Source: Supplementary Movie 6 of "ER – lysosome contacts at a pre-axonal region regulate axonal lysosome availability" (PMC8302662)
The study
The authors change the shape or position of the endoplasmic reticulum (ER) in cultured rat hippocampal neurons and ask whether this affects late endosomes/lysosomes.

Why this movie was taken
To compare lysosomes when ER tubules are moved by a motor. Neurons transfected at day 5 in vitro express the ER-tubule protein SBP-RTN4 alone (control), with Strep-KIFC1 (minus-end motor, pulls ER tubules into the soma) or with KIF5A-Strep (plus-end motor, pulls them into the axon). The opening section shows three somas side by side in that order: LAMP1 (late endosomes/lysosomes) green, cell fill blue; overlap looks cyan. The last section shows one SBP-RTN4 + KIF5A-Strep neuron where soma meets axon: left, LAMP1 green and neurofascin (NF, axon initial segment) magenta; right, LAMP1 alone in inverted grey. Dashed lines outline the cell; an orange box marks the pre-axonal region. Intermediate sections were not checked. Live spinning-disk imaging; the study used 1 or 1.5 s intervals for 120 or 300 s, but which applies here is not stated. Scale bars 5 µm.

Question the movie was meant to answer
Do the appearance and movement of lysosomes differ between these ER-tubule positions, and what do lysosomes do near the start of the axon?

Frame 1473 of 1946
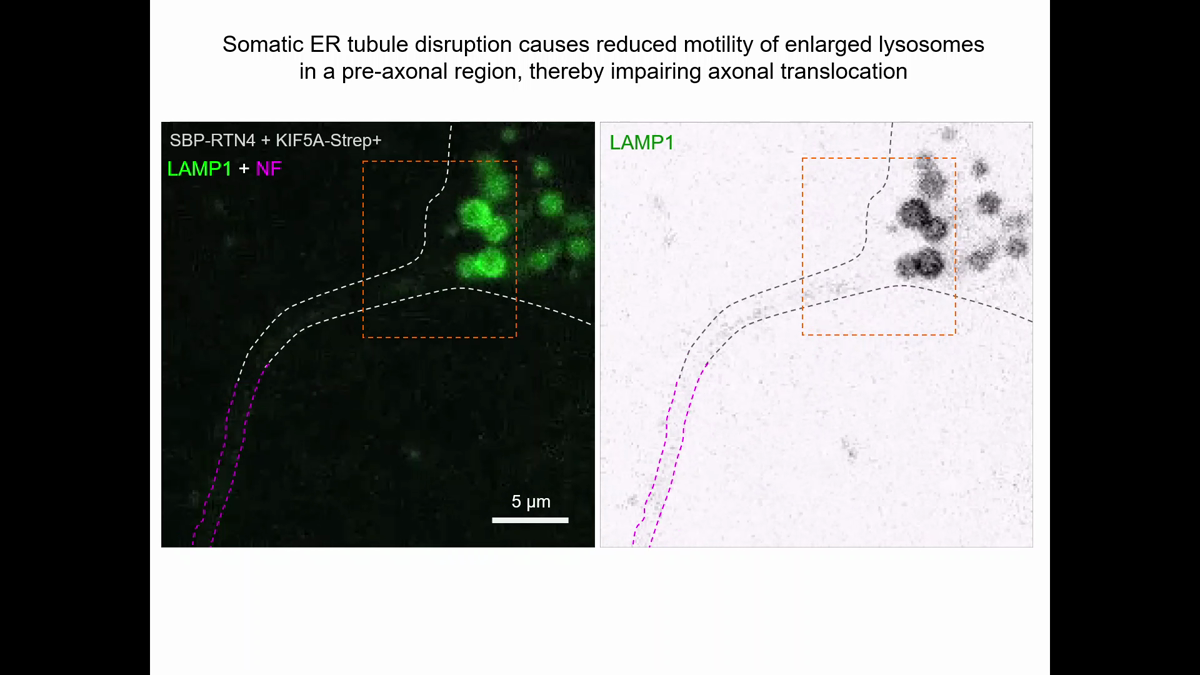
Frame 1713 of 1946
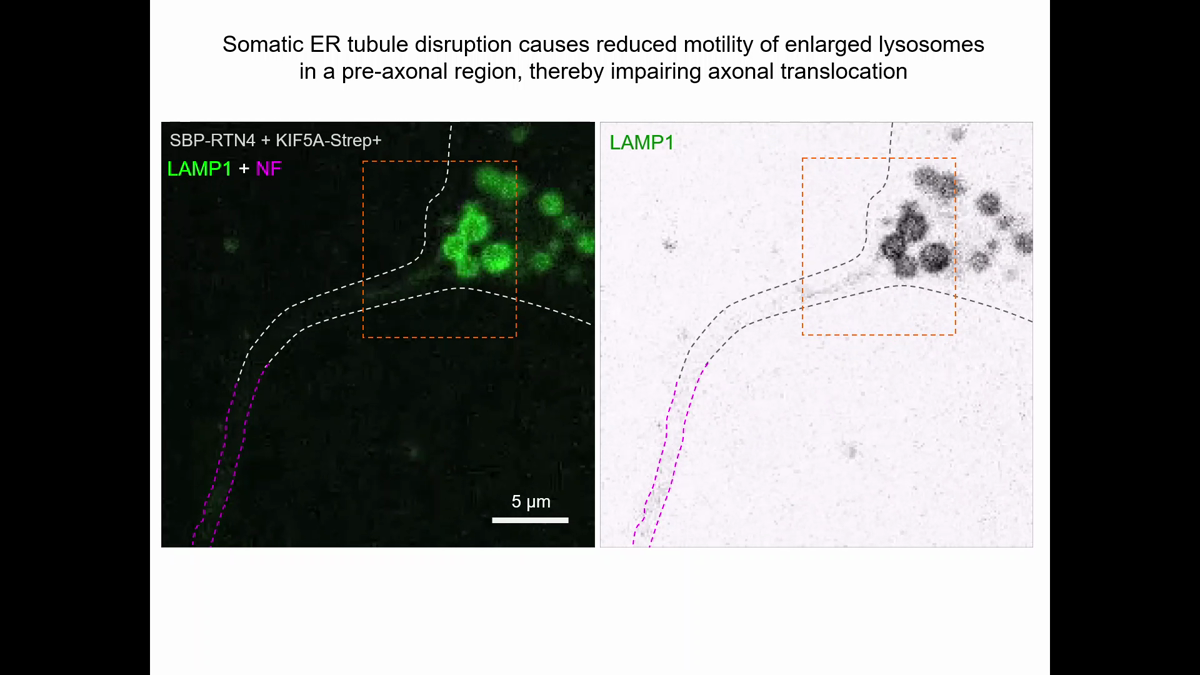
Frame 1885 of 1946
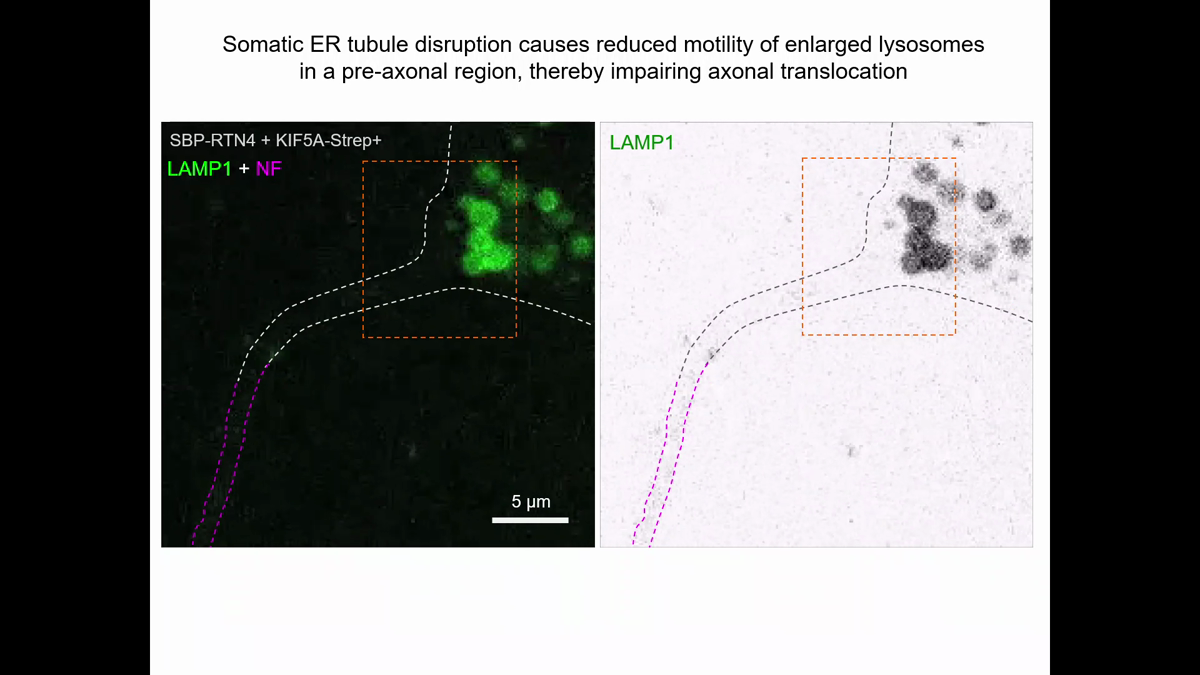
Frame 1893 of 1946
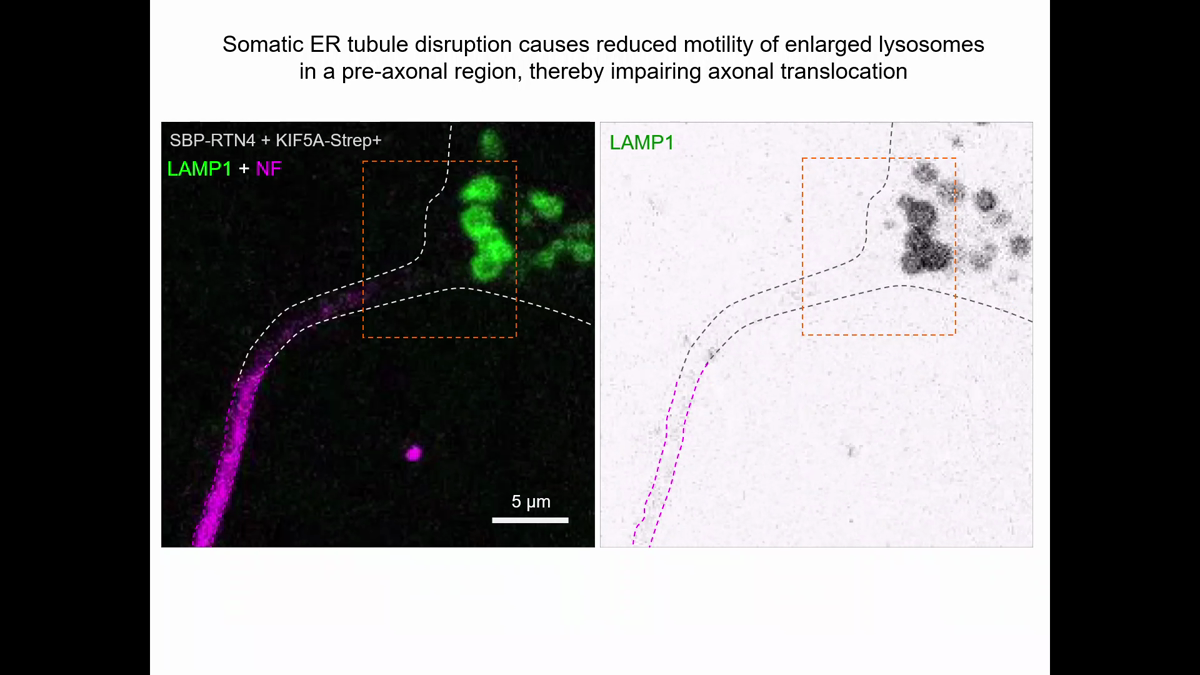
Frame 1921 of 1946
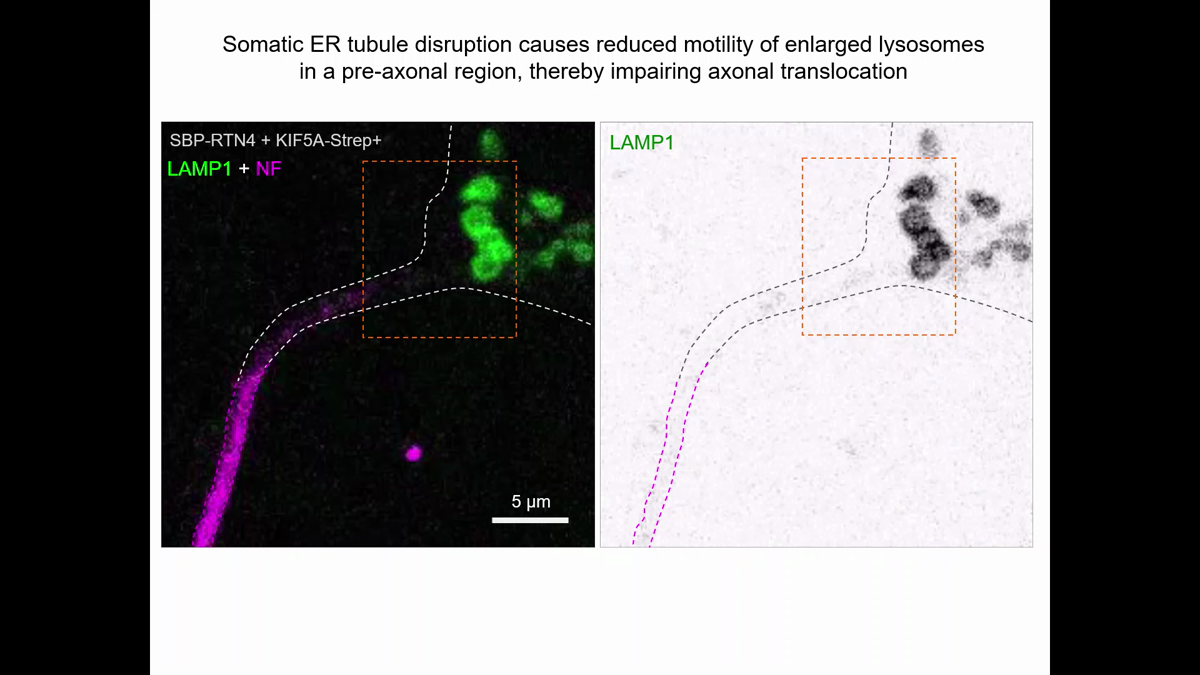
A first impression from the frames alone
Enlarged lysosomes swing 2-3 µm toward the axon side and return, repeatedly. The frames show one member of the touching pair on the axon-facing side at about 1372 and back in line by 1427. A similar displacement starts near 1646, lasts much longer, and is undone by about 1866. A body that only lacked motors or was simply jammed would not make large directed excursions and then return to nearly the same place. Inference: axonward pulling does engage but is opposed by an elastic tether, minus-end motors or recoil of the crowd. The defect may then be failure to sustain or release, not failure to be pulled. The identity of the swinging organelle is probable, not certain, in the second event.

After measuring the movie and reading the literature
Swollen lysosome shuttles at the axon's mouth
In one neuron whose ER tubules were pulled into the axon, one of the swollen lysosomes at the axon's entrance twice moved about 3 micrometres outward and came back, fully once and partly once, for reasons the movie cannot show.

What cannot be tested comes first. This movie has no marker for motors, microtubules or residual ER, one optical plane, and one KIF5A axon mouth. The cause of the movement is therefore open.

What is seen is solid but small: two excursions by one of four fitted lysosomes in one neuron. The middle swollen lysosome slips between its neighbours and moves 3.1 µm toward the mouth in about 16 s, and is nearly back 17 s after its peak, with a pause on the way. Later it starts about 1.1-1.5 µm forward, reaches 2.97 and then 3.06 µm, stays at or beyond 2.5 µm for about 35 s, and ends 1.2-1.5 µm forward of its first resting place. So 'returns to nearly the same place' holds for one event of two. Reference bodies barely shift, contrast is steady, and the body is followed continuously. The bottom lysosome makes a slower, smaller move.

Slow bidirectional motor movement is my best guess, at about even odds. Similar speeds both ways and a slow start to the first return favour it. Several measurements do not. The slowly drifting bottom body has the same persistence (MSD exponent 1.40 against 1.37). M's position correlates with the bottom body in event 1 (0.69) and with the upper body in event 2 (0.96), as repacking of a crowded cluster would predict. Sigmoid and exponential fits nearly tie over one of three windows. A small vesicle moves sideways at the same time, which could mean flow. The turning positions agree closely, but two of three are in one event, a later advance stopped short, and the cell outline is hand-drawn.

I found no repeat in five other movies, with limited power. The P180-knockdown cluster is nearly static; other swollen lysosomes were judged by eye on sampled frames. The tracker missed the known case, and it also reported a 2.8 µm non-returning track in an RTN4+DP1 panel that I did not verify. Movie 4, which has KIF5A axons, was not opened.

The paper reports retention and reduced motility, and counts short remodelling displacements as immobile. I looked at Fig. 3 but not at Supplementary Fig. 3 as an image, so I cannot rule out that it bears on this. Two-way lysosome movement is known (abstracts), as is the pre-axonal boundary. What is left as new is a description of one lysosome's excursions, useful mainly as a reason to track such clusters in 3D with motor inhibition.

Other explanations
1. Passive repacking of touching bodies, about 30%. For: M threads between U and B; M-B distance is 1.7-2.4 µm throughout event 1; position correlations are M-B 0.69 and M-U 0.55 in event 1, and M-U 0.96 in event 2; whole-movie step correlations M-U 0.42, M-B 0.31; L arrives before event 2. Against: in event 1 U moves 0.37 µm and B 0.79 µm while M moves 3.1 µm.
2. Elastic tether or recoil, about 10%. For: similar turning positions; exponential and sigmoid nearly tie to frame 1421. Against: slow start of the return; event 2 holds forward about 35 s and comes back in steps.
3. Cytoplasmic flow or a sideways sweep, about 8%. For: a small vesicle moves about 2 µm sideways as M emerges (1341-1353). Against: right-hand bodies stay still.
4. Drift, focus exchange or swapped identity, about 2%.

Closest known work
Nearest opened: PMC8302662 (source). Same cell and the same retained swollen lysosomes; what is left as new is only the description of two excursions by one of them.
PMC4814528 (passages opened): review of the pre-axonal exclusion zone as a motor- and microtubule-dependent boundary; the same place, no swollen shuttling lysosomes in the passages read.
Not opened, abstracts or openings only: PMC10662051 (reversals of vesicles carrying opposing motors), PMC9452499 and PMC8938454 (two-way lysosome movement through ARL8 effectors), all; PMC13734103 (AIS microtubules restrict degradative lysosome entry), a check.

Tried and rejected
Drift: rejected. Focus exchange and identity swap: judged very unlikely, not formally excluded without z-stacks.
Full return in both events: rejected for event 2.
Elastic recoil by curve shape: inconclusive, not rejected.
Fixed stop at the wall: only plausible. The hand-drawn outline narrows from about 37 px (x=860) to 28-29 px (x=780-800), measured vertically, against M's diameter of about 28 px; but M turns before that throat, and one later advance stopped at 2.2 µm.
Nearest-contour distances in a check are contaminated by dark lysosomes and not used.
Automatic tracking: failed its positive control. Longest non-returning excursions were 2.81 µm (RTN4+DP1), 1.51 µm (control pre-axonal), 1.67 µm (KIFC1) and 0.91 µm (KIF5A soma). The control-soma run is discarded because its crop probably included static background.

